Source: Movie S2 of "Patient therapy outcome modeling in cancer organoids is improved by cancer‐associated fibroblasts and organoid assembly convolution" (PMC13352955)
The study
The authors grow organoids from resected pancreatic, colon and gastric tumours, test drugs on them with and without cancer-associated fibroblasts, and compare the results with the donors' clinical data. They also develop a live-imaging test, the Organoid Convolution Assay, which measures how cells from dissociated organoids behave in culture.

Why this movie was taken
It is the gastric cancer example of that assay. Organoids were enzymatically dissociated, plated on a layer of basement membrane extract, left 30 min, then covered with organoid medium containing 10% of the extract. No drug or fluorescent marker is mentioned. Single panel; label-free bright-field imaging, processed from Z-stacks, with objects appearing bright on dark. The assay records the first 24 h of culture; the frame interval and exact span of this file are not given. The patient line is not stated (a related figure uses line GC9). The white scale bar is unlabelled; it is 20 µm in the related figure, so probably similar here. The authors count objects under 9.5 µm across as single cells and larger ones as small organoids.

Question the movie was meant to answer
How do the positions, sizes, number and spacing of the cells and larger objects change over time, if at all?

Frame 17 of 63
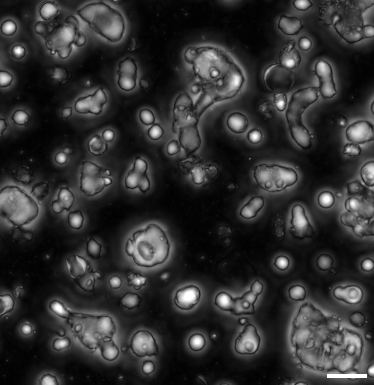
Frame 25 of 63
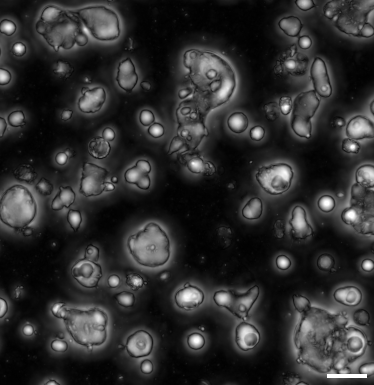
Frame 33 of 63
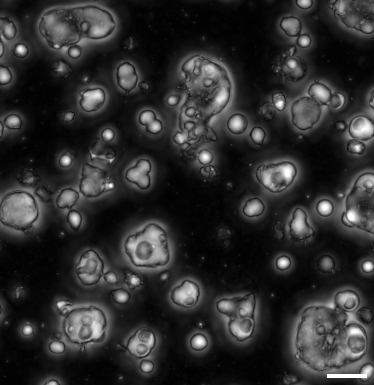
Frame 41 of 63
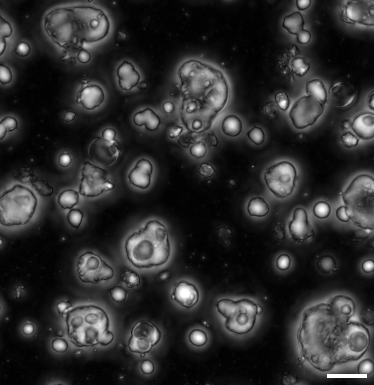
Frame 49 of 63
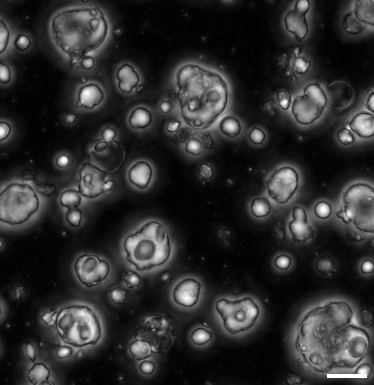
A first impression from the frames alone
A dying unit seems to swell, collapse and swell again before becoming a stable shell. Seen: in frames 17-25 this unit is a thin-rimmed ring about as wide as one cell. It breaks up or is squashed by frames 27-29, is a bright crescent in 31-32 and ragged in 33-36, and from 38-39 becomes a sphere that keeps widening. Notes 5-7 describe only the last swelling. Simple one-way osmotic lysis predicts a single swell-and-burst, as the blister near the cord shows. Inference: the membrane may have leaked and resealed, volume regulation may have failed twice, or a second cell swelled in the same place. In other cells, membrane repair can delay lysis. If the unit is one cell, some cells are damaged but temporarily recover, so one-time viability scoring would misclassify them.

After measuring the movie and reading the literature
Turning, fluid-filling cell mistaken for repeated collapse
A gastric cancer cell (or tiny cell pair) that seemed to swell, collapse and swell again kept widening through the supposed collapse while fluid-filled pockets formed inside it; a later, brief narrowing came while its contents were turning round, so it is more likely a change of view than a recovery from bursting.

Swell, collapse and regrowth is established in none of the five swelling units examined here. The deciding tests (membrane label, impermeant dye, fluid tracer, raw Z-stack) cannot be run on this file, so membrane repair and the nature of the fluid remain untested.

The unit itself is real and traceable from frame 1 to 63. It stays a granular round body to about frame 22. Clear pockets then open inside it (23-30), and by 31-32 one large lobe has pushed bright material into a crescent. What looked like break-up in stills is this remodelling: outlined area rises from 258 px2 at 22 to 365 at 27, 402 at 29 and 472 at 30.

There is a later narrowing: 430, 464 and 415 px2 at 35-37, against 603 and 499 at 33-34 and 701 at 39. Rims are faint and several errors exceed 30 px2. Area also reads low at 31, where the outline misses the faint lobe. Whole-field sharpness does not change. Over 33-37 the bright contents move one way around the unit by about 224°, and at 38 a two-lobed layout like that at 34 returns, turned. A two-vacuole unit in the pancreatic movie changes outline as it turns while keeping both vacuoles. Turning is therefore favoured. Against it, the faint lobe is not seen at 35-37, and a search for a larger outline was weakest at 35-36, though that search could not tell small from large units. Emptying and refilling of one compartment is not excluded.

Two shells here did collapse abruptly, and neither reinflated: the early blister (after 22, followed to 35) and the right-hand shell (after 50, followed to 63). Pockets giving way to one large space are clear in two of the five units, this one and one at the top right. The right-hand shell shows it in part, the blister was already one bubble, and the lower-centre unit kept separate compartments, which counts against a general sequence.

The source passages read do not mention this; Figs 1 and 4 show no such event, and its supplements were unavailable. The nearest opened paper shows vacuoles merging into one in suspended, actin-disrupted MCF-10A cells. What remains is a modest, drug-free look-alike in gastric cancer units.

An inference: at 0.5 µm/px this unit crosses the 9.5 µm limit near frames 23-24 by swelling. Whether the tracker counted it is unknown.

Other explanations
A. One compartment emptied between 34 and 35 and refilled by 39: about 18%. For: real narrowing, upper lobe unseen at 35-37; emptying of endocytic vacuoles outward is known in pancreatic acinar cells (PMC6023832). Against: the contents turn through the same frames, and a two-lobed layout is back at 38.
B. Membrane lysis and resealing (first reader): under 5%. For: a dip of about an hour. Against: it is not at 27-29, and refractive contents persist throughout. Both shells here that abruptly collapsed became ragged remnants and did not reinflate: early blister, burst 22 to 23, followed to 35; right-hand shell, burst 50 to 51, followed to 63 (2 of 2). Two is too few to exclude recovery elsewhere.
C. A second cell swelling in the same place: about 5%. Against: continuous position and contents. A doublet from the start is possible and fits the main reading.
D. Whole-field focus change: under 3%. Against: steady sharpness. A depth change of the faint lobe alone is part of the turning reading.
Untested cause of the fluid: single-cell vacuole, lumen of a doublet, or dying-cell swelling.

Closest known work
Nearest: PMC11542918 (opened by passage), giant unilocular vacuole in suspended MCF-10A cells. Same: live-imaged vacuoles enlarge and merge into one giant vacuole. Differs: actin was disrupted, cells were in suspension, Matrigel suppressed it, and cells survived and recovered. Left as new here: only that a similar-looking sequence occurs in gastric cancer units on basement membrane extract with no drug mentioned; whether it is the same process is untested.
PMC3118192 (opened by passage), methuosis in glioblastoma: same, vacuoles fuse and cells rupture; differs, drug-induced and tracer-proven.
PMC12238380 (opened by passage): lumens merge into one in MDCK cysts, pancreatic spheres and epiblasts; same, fluid spaces fuse; differs, labelled multicellular models.
PMC6023832 (opened by passage): acinar endocytic vacuoles rupture or exocytose; precedent for rival A.
PMC8748936 (abstract only): signet ring gastric organoids; no such dynamics in the abstract.

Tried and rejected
Free circle fit: locked on the bright neighbour. Global defocus or drift. Collapse at 27-29. Radial profiles for the faint lobe at 35-37: no clear rim, inconclusive. Large-outline search: weakest at 35-36 but not discriminating, since it also scored 0.72 on the small unit at 26. S1 threshold areas: threshold-dependent; only axis ratio and pictures used. Movie S3: tracks hide the cells.

